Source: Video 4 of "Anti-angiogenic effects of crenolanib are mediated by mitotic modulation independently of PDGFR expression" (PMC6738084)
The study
The authors test crenolanib, a tyrosine kinase inhibitor designed against PDGFR and FLT3, on endothelial cells, tumour cells and fibroblasts. One assay places human endothelial cells (HUVEC) and primary human brain pericytes, alone or together, in 3D growth factor-reduced Matrigel.

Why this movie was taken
It belongs to a set of six (HUVEC alone, pericytes alone, co-culture; each with DMSO or crenolanib). By its place in the set, this should be pericytes alone with 5 µM crenolanib; the caption does not say so, and the order of control and drug is inferred. Pericytes carry a cell tracker dye, shown red according to the results text (the methods and supplement give other colours); green would be HUVEC. Single panel, live confocal imaging, stated as 10 h in total. The supplement says one frame per hour, which does not fit the 96 frames in the file, so the interval is uncertain. No clock or scale bar.

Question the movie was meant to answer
How do pericytes without endothelial cells move and arrange themselves in Matrigel when crenolanib is present?

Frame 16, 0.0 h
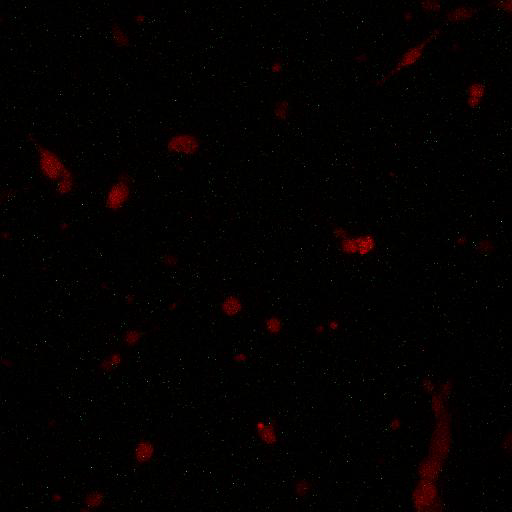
Brain pericytes sit here in a soft, laminin-rich matrix without the endothelial cells they would normally wrap. Endothelial cells secrete PDGF-BB, PDGF-DD, endothelin-1 and other factors that drive pericyte invasion and recruitment, and in 3D collagen pericytes without them did not migrate (PMC9441561). The experiment asks what they do on their own with crenolanib, if this is the drug-treated member of the set.

They have been assembling in the roughly two hours of the file before this frame. The central cluster formed when a knobbly, round pericyte crossed about three cell widths and reached another some 0.4 h ago, covering most of the gap in about 15 minutes; a fainter third body lies beside them. It is therefore a meeting of cells, not a division. A row of touching round cells near the lower edge has stretched into a long strand that reached smaller bodies above, and an oval cell near the upper edge has grown a process at each end. An oval pericyte left of centre has just taken on a small neighbour, now seen as a second lobe, and a tapered cell beside it touches another.

Protrusion, crawling and contact therefore work without endothelial cells, although many solitary cells stay round. Small labelled bodies may be fragments or cells only partly in the optical section, so they do not show death.

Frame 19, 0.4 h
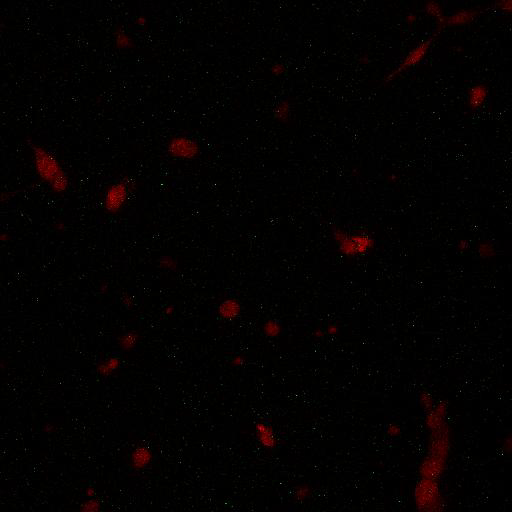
The already polarised and clustered pericytes are remodelling, while the solitary round ones are mostly carried along. Near the upper edge, the spindle cell has advanced slightly toward two neighbours, and its leading process now appears continuous with theirs at a Y-shaped junction. Contact is likely, although one optical plane cannot prove adhesion. Protrusion and actomyosin traction therefore still operate without endothelial cells, and, if this is the drug arm, despite crenolanib.

The long strand has shortened from its free, forked end and become more distinctly lobed, as expected if its cells are contracting and rounding against one another, though tilting out of the plane could contribute. A two-lobed body has merged into one compact oval, and the central cluster is changing outline.

The round cells extend no clear processes. They and the small bodies shift in similar directions to nearby objects, more so in the lower field, suggesting gel deformation or stage drift rather than crawling.

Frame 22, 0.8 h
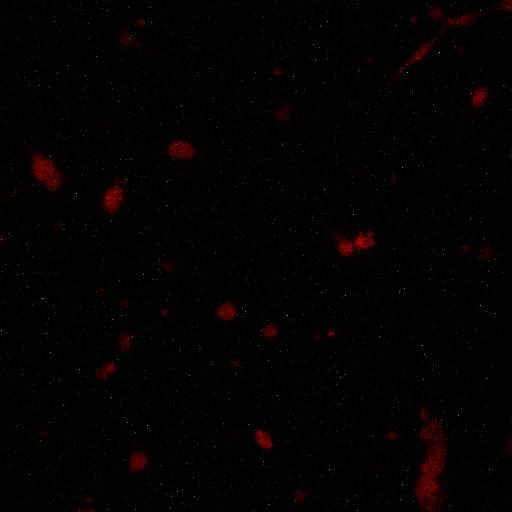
Contraction now dominates over spreading, and it acts mainly in pericytes that touch one another. The central cluster has steadily resolved into two bodies with a narrow cleft. These are the two pericytes that met before 0 h, now rounding up and loosening their contact, probably as cortical actomyosin tension overcomes adhesion; their separate arrival rules out reading the pair as daughters of one division. The knobbly outline belongs to the partner that crawled in and may be blebbing, which is not enough to call death.

The long strand keeps shortening beyond the local drift, and its forked free end has drawn into a blunt lobe. At the Y-junction, the spindle cell and one neighbour now lie along a nearly straight line, while the third cell has rounded, suggesting tension along the linked pair.

Solitary round cells still do not polarise. Cells in the upper field shift slightly differently from those below, which favours gel deformation over stage drift alone.

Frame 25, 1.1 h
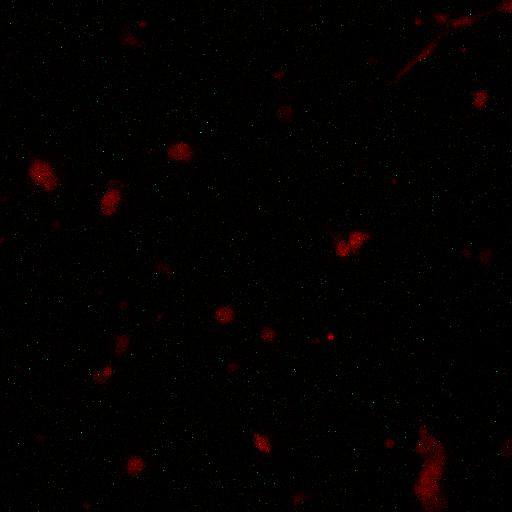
The touching pericytes have strengthened their contact rather than separated. The central pair keeps its narrow cleft at first, then closes it late in the interval as one partner swings over the other and they press together along a broader face. Contact between these two cells is therefore reversible, loosening and re-forming within an hour. The knobbly partner pushes out a lobe and then loses it, more like reversible, actomyosin-driven blebbing than progressive fragmentation, although the single plane limits that call.

The long strand's free end retracts further than nearby bodies drift, and the strand becomes wider and more bent, consistent with continued contraction. At the Y-junction, the spindle cell has thinned and straightened, probably under tension, while the third cell, which I called rounded, has elongated against its neighbour.

The tapered pericyte has lost its visible tip and become a smoother oval that takes in the small neighbour it touched, through retraction and close apposition, or tilt. Solitary round cells still only drift.

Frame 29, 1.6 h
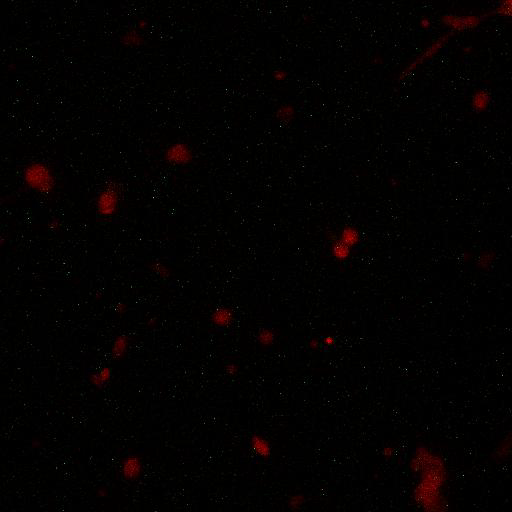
The connected pericytes keep contracting, and they now appear to drag the matrix with them. Small labelled bodies around the Y-junction shift along the chain toward the brighter cell at its outer end, while more distant bodies barely move. Beside the long strand, a small body moves in the same direction as the retracting free end, farther than most cells elsewhere. Such local gradients fit actomyosin pulling on soft gel through integrins better than stage drift. The spindle is thinner and dimmer, so it may be stretched or partly leaving the focal plane. The third cell is now hard to distinguish from its neighbour, probably through closer apposition.

The central pair has become two smooth, similar spheres by losing the upper partner's side extension, and their axis has turned; the contact narrows to a waist. High cortical tension probably rounds the two neighbours against each other. They look like matched daughters, but they are the two cells that met before 0 h, so the resemblance says nothing about division or about crenolanib's mitotic effect. One large oval pericyte also rounds.

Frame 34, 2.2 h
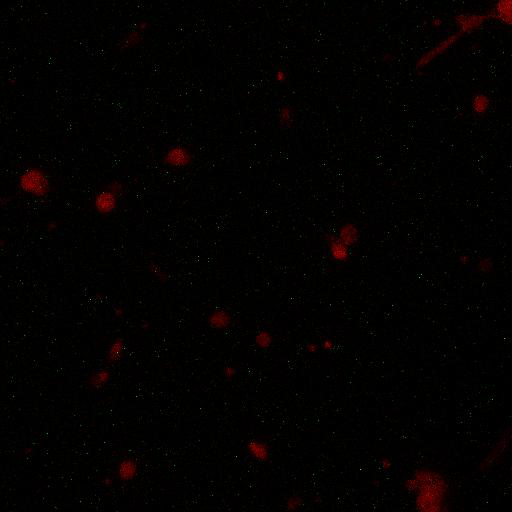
The Y-junction chain is now drawing itself in. The spindle pericyte, which had been stretching, shortens and thickens as its free rear end moves toward the junction faster than its front, while the brighter outer cell comes further into view. Its rear grip has probably yielded, letting stored actomyosin tension pull the cell forward. Small bodies beside the chain travel with it, yet a round pericyte just below hardly moves, which supports local gel traction.

The long strand shows the same pattern: its free end retracts steadily, a nearby body follows about half as far, and distant cells shift much less. A faint elongated process near the strand becomes clearer, by extending or entering the focal plane.

The central pair stays a doublet, but its upper partner dims at the end while the faint third body beside the lower one shows again. This probably reflects the group tilting through the focal plane, so the cells' relative brightness should not be read as a change in the cells themselves. Solitary round cells remain unpolarised.

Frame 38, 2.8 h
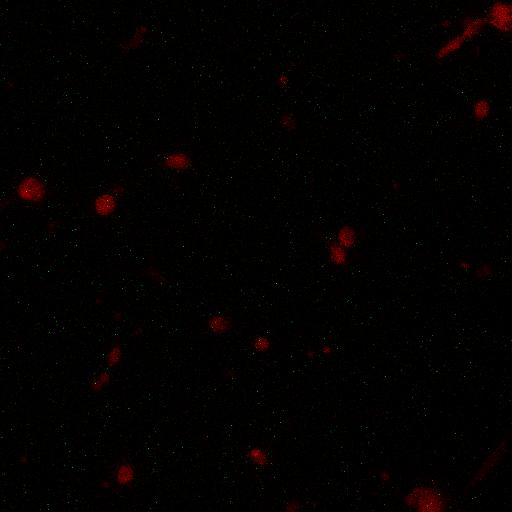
The Y-junction pericytes are now contracting along a single line. The spindle's free rear advances toward the junction by roughly one round-cell width, while the middle cell hardly moves beyond drift, so the spindle grows shorter and thicker and lines up with it. Most of the shortening therefore happens inside the spindle. The outer cell comes into the field as a nearly round body, moving inward a little beyond the shared drift. Two small labelled bodies beside the chain shift toward it, while the round pericyte just below only drifts. This strengthens the case for actomyosin pulling on gel through adhesions, although a tug from outside the field could add to it.

The long strand has largely withdrawn past the lower edge, so its shortening can no longer be separated from translocation. The faint process beside it moves the same way and looks slightly longer, through stretch or extension.

The central pair's partners trade brightness and the faint body beside them fades again, as tilt through the focal plane would produce. Solitary round cells still show no clear processes.

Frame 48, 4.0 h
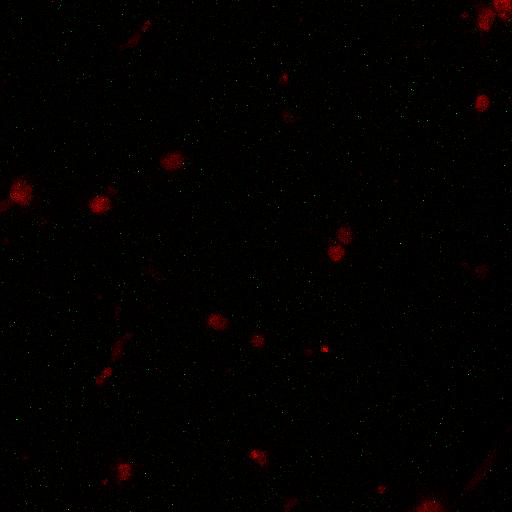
The Y-junction chain has collapsed into a compact cluster. The spindle's free rear draws in at a nearly constant rate, about a quarter of a round-cell width per frame, so that spindle and middle cell first become one short rod and then, by 4.0 h, a rounded body against the outer cell. Steady retraction without a snap fits continuous actomyosin pulling with adhesions yielding one after another. A small body beside them shifts inward, while the round pericyte below moves little, again indicating local gel traction.

At the left margin, the large round pericyte gains a clearer connection to a neighbour at the edge and moves toward it, with nearby cells following less far. It was therefore not truly solitary. In the lower left, a small body approaches the upper end of an elongated pericyte until they appear joined, and near the upper left a faint pericyte and its small neighbour line up as a thin spindle. Protrusion and new contact thus continue alongside contraction.

The central doublet persists, its lower partner now brighter. Most isolated round cells remain unpolarised.

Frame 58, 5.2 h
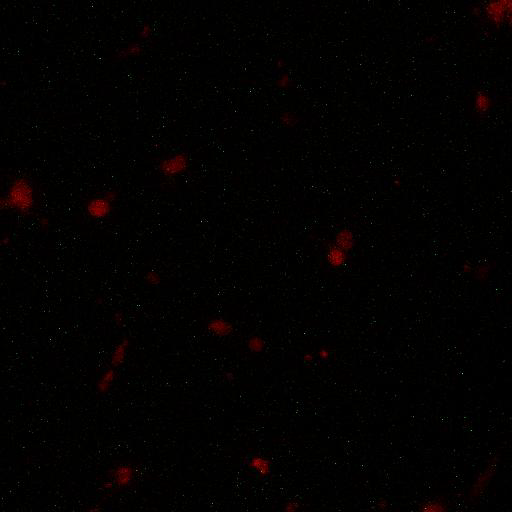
The pericytes have slowed into a quieter phase, with contraction persisting mainly where they were already gathered. The collapsed Y-junction cells draw into one tighter mass and withdraw toward the field corner by about 4.6 h, while the round pericyte below stays put. Sustained actomyosin tension probably packs them together, though part of the cluster is now out of view.

Near the remnant of the long strand, a small body moves toward the lower edge two to three times as far as most other cells, so the gel is probably still being pulled there. Displacement is smaller in the upper field, again favouring uneven gel deformation over crawling.

In the lower left, the small body at the elongated pericyte's upper end becomes continuous with its tapering tip, while a two-lobed neighbour lengthens and aligns end to end below, still across a narrow gap. The upper-left spindle does the reverse, parting into two bodies. A faint elongated cell above the aligned pair becomes compact, by retraction or tilt. The central doublet keeps its spacing. Among the round cells, one near the field's middle is drawing out into an oval, about 1.4 times as long as wide, so slow polarisation has begun in at least one.

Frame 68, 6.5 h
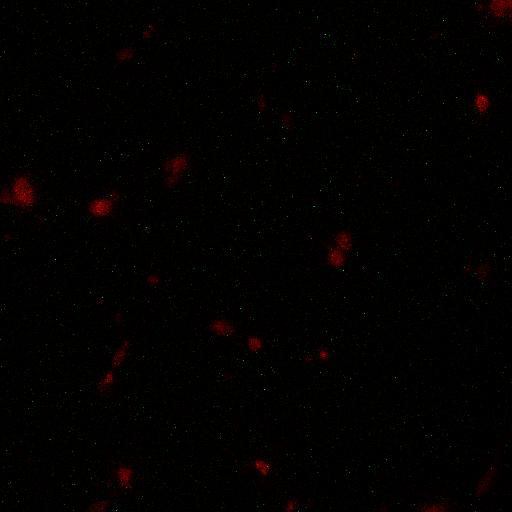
Most pericytes are now holding position, but a few change in ways that gel drift cannot easily explain. In the upper middle of the field, a small labelled body stays almost still until about 5.9 h, then moves by more than the width of a round pericyte within roughly 20 minutes and slows, while a neighbour just below it barely shifts. If it is a whole cell, this looks like active migration, probably protrusion followed by sudden release of rear adhesions. A tug from a cell outside the focal plane remains possible.

The oval pericyte in the left-centre turns its long axis, becomes irregular by 6.1 h and then shows a second lobe below. It absorbed a small neighbour around 0 h, so the lobe may be that partner reappearing as readily as a protrusion, and division cannot be inferred.

In the lower left, a round pericyte turns angular while another cell enters at the edge beside it. Near the lower right edge, the elongated pericyte looks shorter and thicker, consistent with contraction or tilt. The aligned pair keeps its gap and the central doublet its spacing. If crenolanib is present, it has not abolished motility.

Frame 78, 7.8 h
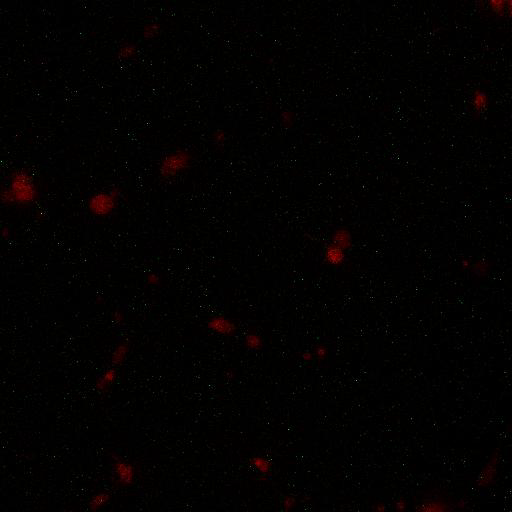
One small pericyte is migrating in bursts while most others hold position. The upper-middle body that jumped earlier stays still until about 6.9 h, then covers most of a path two to three round-cell widths long by 7.4 h and slows, ending nearer the left-centre oval pericyte. Its former neighbour barely moves. A second pause and run beside a stationary neighbour favours active crawling, probably cycles of gripping, actomyosin loading and rear release, over a single outside tug. Whether it senses the oval cell is a guess.

That oval cell's lower lobe swings sideways, shrinks by 7.4 h, briefly returns and is gone by 7.8 h, leaving the cell elongated. Reversible protrusion or blebbing fits, but so does a small attached partner moving in and out of the plane.

Other cells change shape in place. In the lower left, the angular pericyte lengthens by about 7 h and pushes out a process by 7.8 h, and the round cell near the field's middle keeps elongating, so late polarisation is not confined to the migrating cell. The doublet keeps its spacing. If crenolanib is present, individual migration and protrusion persist.

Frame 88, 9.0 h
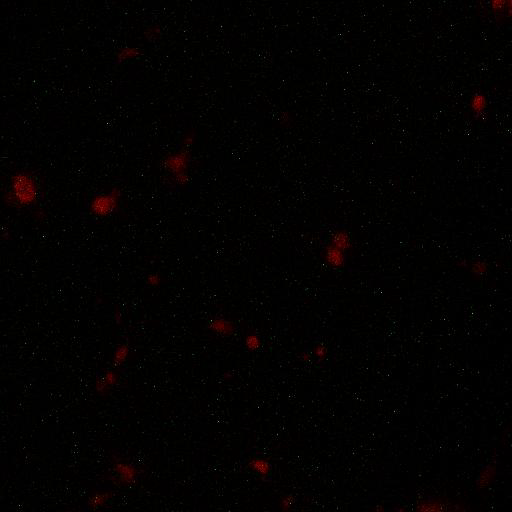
The migrating small pericyte, if it is a whole cell, has reached the left-centre oval pericyte and stopped there. It covers most of the remaining gap by 8.0 h, arrives beside the oval cell's upper end by 8.1 h, and holds that place through 9.0 h. Faint dye later bridges the two, so contact is likely. A third run ending in arrest supports active migration and makes attraction to the oval cell more plausible, perhaps by soluble cues or gel strain, though one encounter could be chance. The oval cell becomes more elongated toward the newcomer, while a lower lobe appears by 8.4 h, weakens and shows again at 9.0 h, through reversible protrusion or an attached partner.

The short extension of the round pericyte to its left is not new: a small, faint body has sat on that side since 0 h, so it is a lasting companion or process and no sign of polarising toward this pair. At the left margin, the large pericyte's edge neighbour fades from its side by 9.0 h, leaving a smoother oval; the contact has loosened or the neighbour has left the focal plane. The doublet keeps its spacing. If crenolanib is present, pericytes can still meet without endothelial cells.

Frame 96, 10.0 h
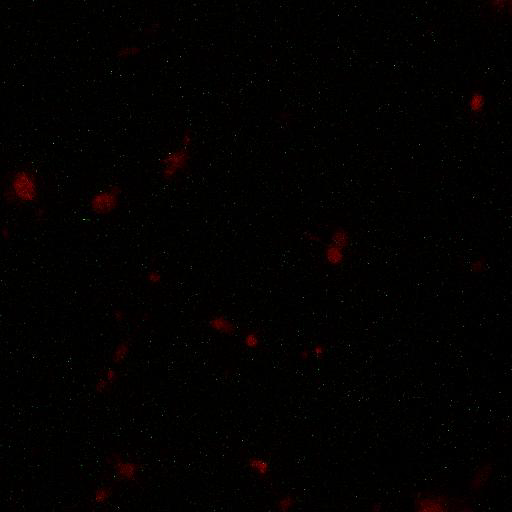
The pericytes end the movie mostly settled, with shape change outlasting travel. The small migrating pericyte, if it is a whole cell, stays at the upper end of the left-centre oval cell throughout, so its arrest has lasted nearly two hours, supporting stable adhesion over a passing encounter. The oval cell's lower lobe remains on one side until about 9.6 h, then swings below and across by 10.0 h, aligning the cell with its partner. Reversible cortical protrusion, a small attached partner or shared tension could do this, though tilt is possible.

The round pericyte to its left keeps the faint companion it has had all along. The doublet's spacing still holds, and the thin faint strip beside its upper partner, seen on and off since about 5 h, lies where the third body sat at the start, so it is probably that cell or its process and not a new outgrowth. The once-round cell near the field's middle stays elongated, about 1.7 times as long as wide.

Most cells shift slightly together, as passive drift would produce. If this is the drug arm, crenolanib has left contraction, contact and some motility intact, but no extended network forms.

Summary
Pericytes grip Matrigel through adhesion receptors, probably integrins, and pull with actomyosin; without endothelial cells, they lack that source of PDGF-BB. They assembled first: in the roughly two hours of the file before 0 h, touching round cells stretched into a strand, an oval cell grew a process at each end, and one pericyte crossed about three cell widths to join another. Then tension dominated where cells touched. The strand shortened and had mostly withdrawn from view by 2.8 h. The spindle linked with neighbours by 0.4 h, stretched, then drew in steadily from about 2 h until the chain was a compact cluster by 4.0 h. Nearby bodies moved with both structures, suggesting gel traction, although shared drift over the first hours complicates this. The cells that met persisted as a doublet from about 1.6 h. After about 5 h most pericytes held position. One small body, perhaps a whole cell, ran in bursts from about 5.9 h, reached an oval pericyte at about 8.1 h and stayed. A few round cells polarised late: one lengthened to 1.7 times its width by about 8 h, and another grew a process by 7.8 h.

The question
The movie answers this partly. Pericytes without endothelial cells extend, meet and link (before 0 h), contract those structures into compact masses (0–4.0 h), and then mostly stay in place; a minority change shape or travel (5.2–8.1 h). They end scattered as singles, pairs and clusters, with no extended network. The 0, 1.1, 2.8, 4.0, 6.5 and 10.0 h frames show this course. If crenolanib is present, contraction, contact and some motility persist. In Video 3, presumably the DMSO partner, pericytes are about twice as numerous, mostly round, and show no comparable strand or spindle. This pair therefore gives no sign that the drug suppresses these behaviours, but with one field each and different densities it cannot show that the drug promotes them. Drug identity remains inferred, though Videos 1 and 2, presumably endothelial cells alone, fit the order: networks in the first, only short chains and clusters in the second. Timing is uncertain, and survival and division remain unmeasured.

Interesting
First, two encounters followed a run and then an arrest: the pair that met before 0 h and the small body that stopped at the oval pericyte. In 3D collagen, pericytes without endothelial cells did not migrate (PMC9441561), so residual factors in Matrigel or signals between pericytes may suffice here. I am moderately confident in active movement, but not in attraction. Volumetric imaging with nuclear and membrane labels, many tracked encounters, and beads in the gel would test it.

Second, contraction and shared drift were strongest early and both later subsided. Pericytes may tension the gel until forces balance, or the gel may simply settle. Confidence is moderate for local traction, low for field-wide traction. Traction microscopy with cell-free gels and myosin inhibition would separate these.

Third, the central doublet looks like a pair of daughter cells but is not: its partners were apart at the start of the file and came together. They stayed attached for over eight hours, which favours stable adhesion, with high confidence in their separate origin. In a study of a drug with mitotic effects, this warns against counting doublets as delayed divisions. Histone and tubulin reporters with matched DMSO imaging would measure division properly.

